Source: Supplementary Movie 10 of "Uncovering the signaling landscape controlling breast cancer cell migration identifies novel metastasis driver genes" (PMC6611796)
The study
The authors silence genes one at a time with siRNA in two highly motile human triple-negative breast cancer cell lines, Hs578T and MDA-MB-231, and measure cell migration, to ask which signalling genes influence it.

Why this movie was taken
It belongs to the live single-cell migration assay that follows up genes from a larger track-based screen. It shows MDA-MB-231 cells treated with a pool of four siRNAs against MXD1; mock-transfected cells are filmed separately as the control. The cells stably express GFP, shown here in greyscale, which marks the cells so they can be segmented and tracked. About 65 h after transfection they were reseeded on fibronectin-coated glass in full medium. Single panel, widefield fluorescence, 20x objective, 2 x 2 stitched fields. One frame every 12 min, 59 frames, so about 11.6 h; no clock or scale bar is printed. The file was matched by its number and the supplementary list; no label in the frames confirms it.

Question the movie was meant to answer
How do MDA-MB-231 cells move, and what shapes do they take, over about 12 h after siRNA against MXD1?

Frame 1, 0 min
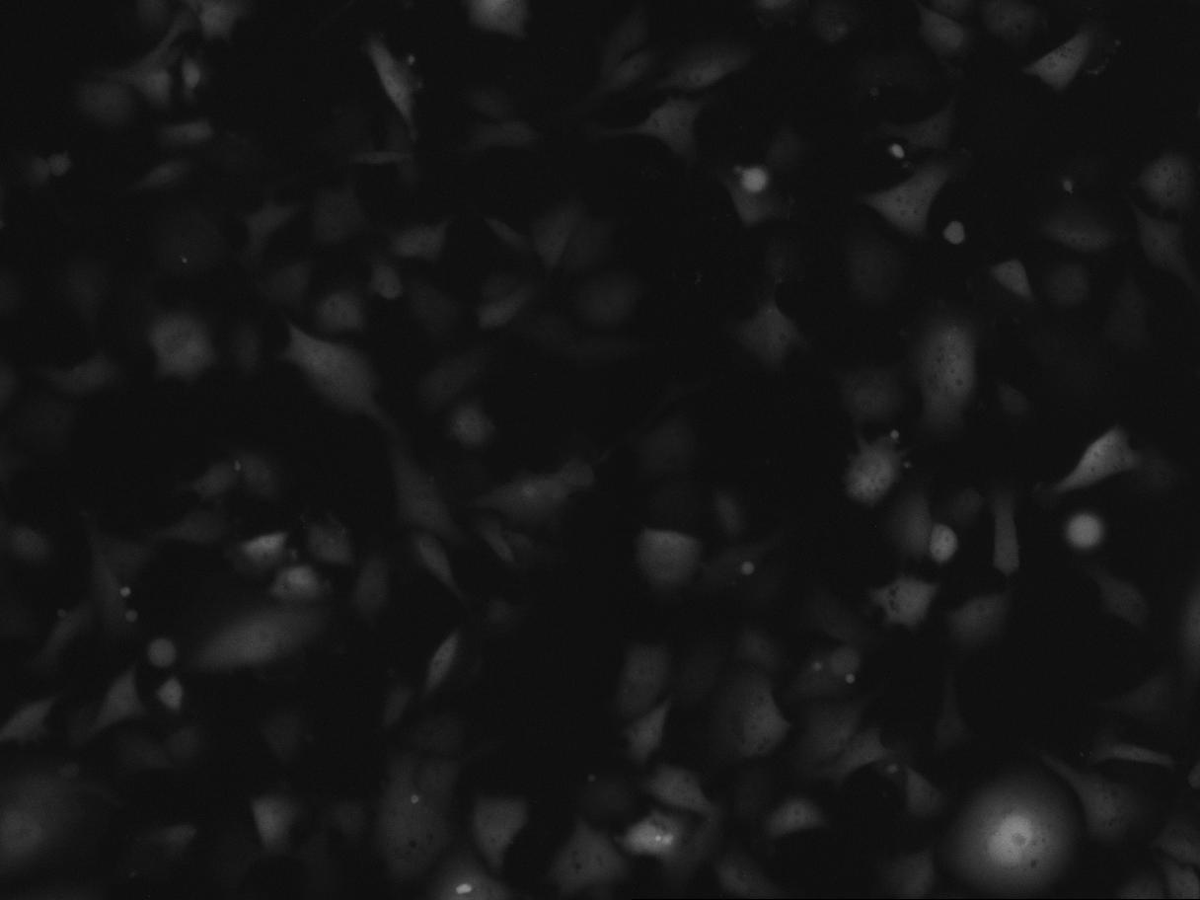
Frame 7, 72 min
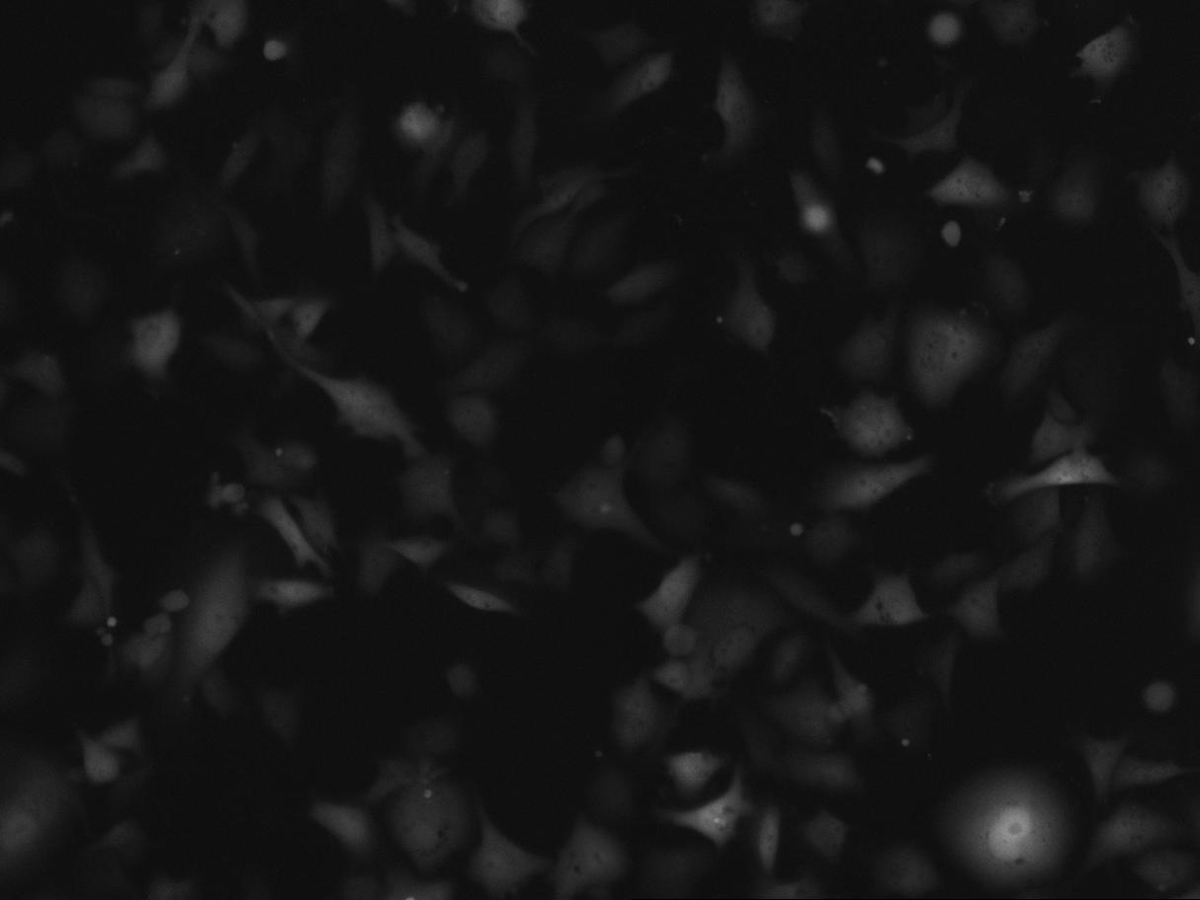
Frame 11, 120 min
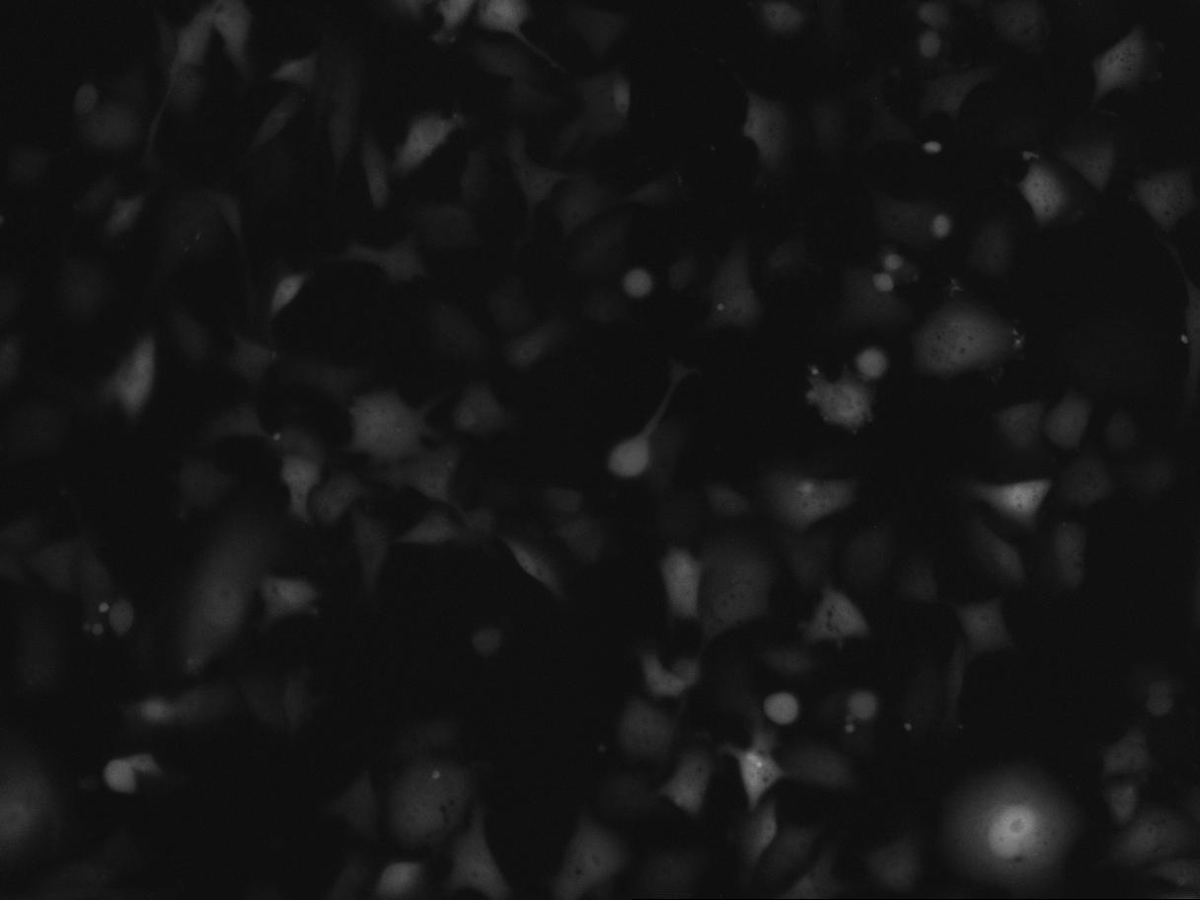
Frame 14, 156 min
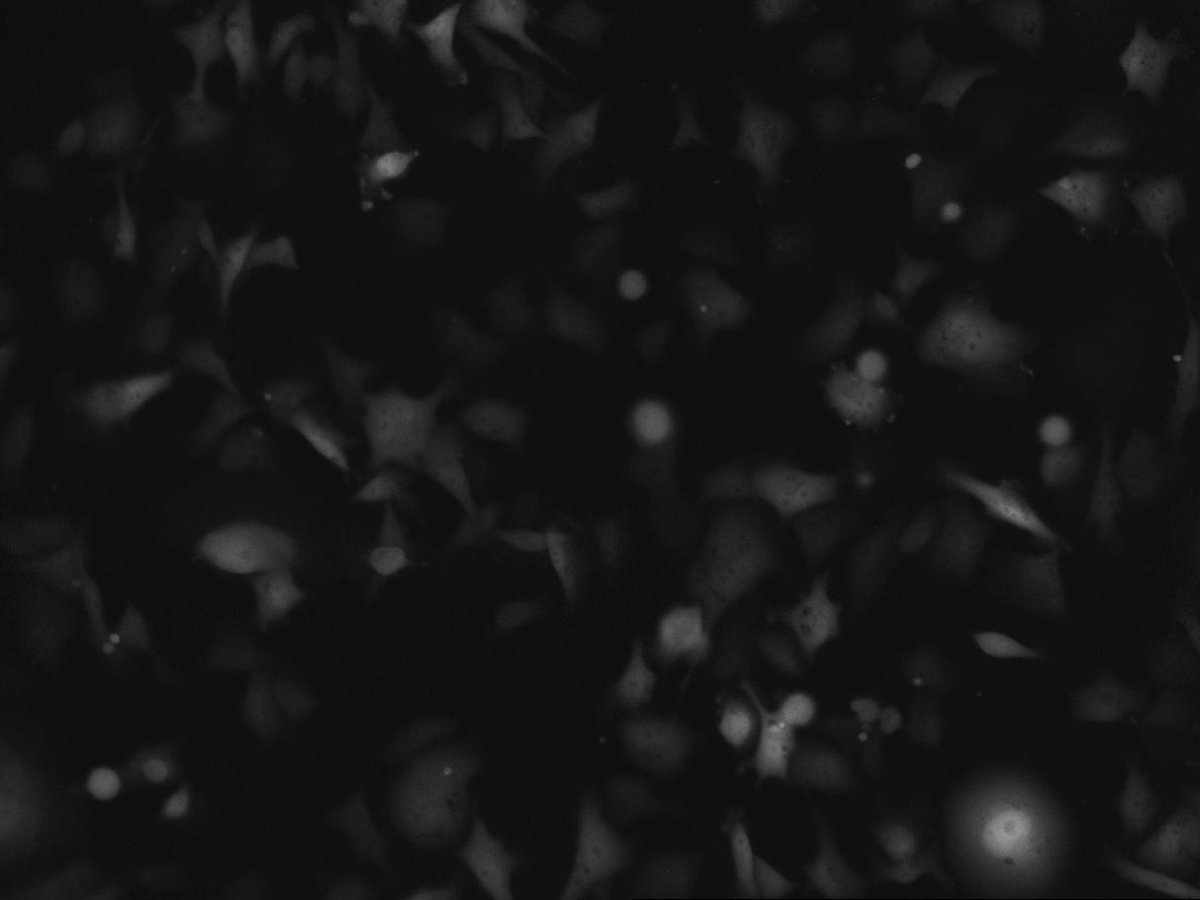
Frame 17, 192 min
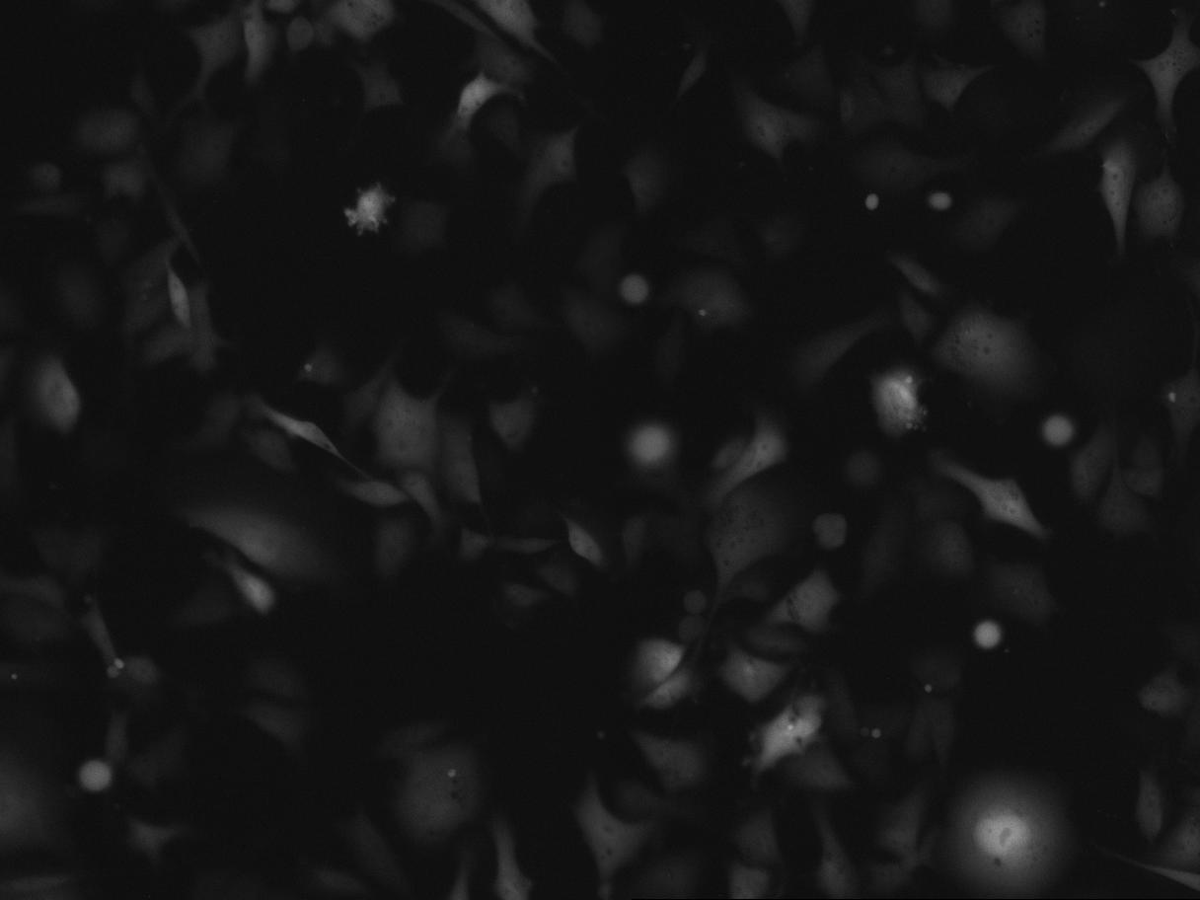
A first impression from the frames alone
Mitotic rounding is long and very variable in one culture. Frames: cells that round and later split stay spherical for anything from about 48 min to more than two and a half hours, and the sphere right of centre is still single about 120 min after rounding. Earlier counting gave a median near 108 min here against about 54 min in the mock movie. Established: long rounding often means delayed spindle checkpoint satisfaction, and MXD1 antagonises MYC. Inference: MYC-type replication or spindle stress could stretch mitosis, which would also remove cells from the migrating pool and bias a track-based migration screen. One field each, so this is only a lead.

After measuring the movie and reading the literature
Slower cell division in one MXD1-silenced field
In one filmed field of breast cancer cells with MXD1 silenced, 5 of 11 completed divisions kept the cell round for 96 minutes or more, against 5 of 22 in the one control field, but one field each cannot show that losing MXD1 is the cause.

The decisive test, replicate wells with a non-targeting siRNA, cannot be run: there is one siMXD1 and one mock field of these cells. What follows describes two fields.

When MDA-MB-231 cells enter mitosis they pull in, brighten into a sphere and cleave. In the siMXD1 film some round and cleave in 48 min (x947 y32, frames 6 to 10), while others stay spherical for 132 to 156 min and still divide in two (x649 y272, frames 8 to 20; x484 y72, frames 47 to 58). The sphere right of centre rounds at frame 49 and is single at the end, at least 120 min later. The observation holds.

I shuffled strips from five films and scored them without labels, though I had seen the MXD1 and mock strips before. Completed divisions had a median of 84 min with siMXD1 (n=11), 54 in mock (22), 72 with siBPTF (16) and 48 with siITGB1 (7). Five of 11 lasted 96 min or more, against 5 of 22 in mock. The strength of the difference depends on the rule: Mann-Whitney p=0.053; log-rank 0.0009, 0.004 or 0.047 with all, only end-of-film, or no unresolved spheres; the bootstrap interval for the median difference, -12 to 84 min, includes zero. Adding small spheres scored unblinded gives 96 (13) against 60 (29), p=0.012.

Several results cut against a special role for MXD1. Completed events do not differ from siBPTF (p=0.80). Mock has 132 and 144 min divisions and the same relative spread. Mock cells had no siRNA. Well or transfection effects therefore lead; siITGB1 at mock level argues against a uniform siRNA effect, on seven events. Without a chromosome or spindle marker the checkpoint, replication-stress and MYC ideas are untested. The proposed screen bias finds no support: summed round time is 2088 min in each field, about three cells at a time.

The source paper uses the films for speed and trajectories (Fig. 3). Its proliferation figure, Suppl. Fig. 20, omits MXD1, and the text and supplement passages read report no mitotic timing. The nearest paper opened shows COASY knockdown prolonging mitosis through TPX2; MYC-high breast cancer cells also have altered TPX2-rich spindles. What would be new is only the MXD1 link, and one field cannot carry it. Re-scoring replicate mock, non-targeting and single-siRNA MXD1 wells would settle it cheaply.

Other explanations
1. On-target MXD1 loss lengthens mitosis: about 20%. For: log-rank against mock 0.0009-0.047 and against siITGB1 0.004-0.025 (blind set, by censoring rule; 0.0006 vs siITGB1 with all unresolved spheres). Against: not separable from siBPTF on completed events; no replicate, single siRNAs or rescue in the movies, and no MXD1 knockdown check in the passages read. A MYC, checkpoint or replication-stress mechanism is wholly untested: no chromosome or spindle marker.

2. Off-target effect of the siRNA pool on a mitotic gene: about 15%. Would need the four single siRNAs; cannot be separated here.

3. Scoring artefact: about 5%. For: blinding imperfect; 8 of 19 scored MXD1 spheres unresolved; one dim blebbing sphere (x744 y169, counted as unresolved at 180 min) may not be mitosis; one lobed sphere (x849 y523) was left out; completed events alone are borderline (p=0.053). Against: long events end in visible two-cell splits.

4. GFP brightness (possible phototoxicity) or time in the film: no correlation with duration (rho -0.14 MXD1 and -0.12 mock for contrast; 0.05 for start time), but with 11 and 22 events a weak effect would be missed.

5. Screen bias from rounded cells: not supported. Summed round time is 2088 min in each field (blind set 1872 vs 1704), about 3 round cells at a time, though detection is not exhaustive. No migration speed was measured with and without round cells.

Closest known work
Nearest opened: PMC5847545. COASY siRNA lengthens mitosis (nuclear envelope breakdown to anaphase, H2B live imaging of A549 cells) through excess TPX2, and causes multinucleation, also in MDA-MB-231. Same: an unexpected gene knockdown prolongs mitosis in human carcinoma cells. Differs: other gene, chromosome marker, mechanism and rescue shown. 

PMC11040394 (opened by keyword): MYC-high breast cancer cells have shorter spindles with more TPX2; cites Rohrberg 2020 (not opened) for error-prone mitosis under MYC. Differs: MYC gain, spindle shape, no duration found in the passages read.

PMC13036276 (abstract only; full text not open): loss of a POU transcription factor delays mitosis.
PMC9515223, PMC7476821 (abstracts only): MXD1 in proliferation and cell cycle; no mitotic timing in the abstract text shown.

Left as new: only a possible link between MXD1 loss and longer rounding, seen in one field. No paper timing mitosis after MXD1 loss was found in these searches.

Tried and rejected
Template matching missed obvious mitoses; a first radial-edge detector was too slow and permissive, then replaced. A background job gave no output and was rerun. Automatic track lengths were rejected as durations because they merge mothers, daughters, debris and ITGB1-rounded cells. Ambiguous strips were left out of the blind score. Brightness and film-time explanations found no correlation. An end-censoring line in a check was wrong and is replaced by a check. PRPF4B is too sparse; BUD31 gave two events.

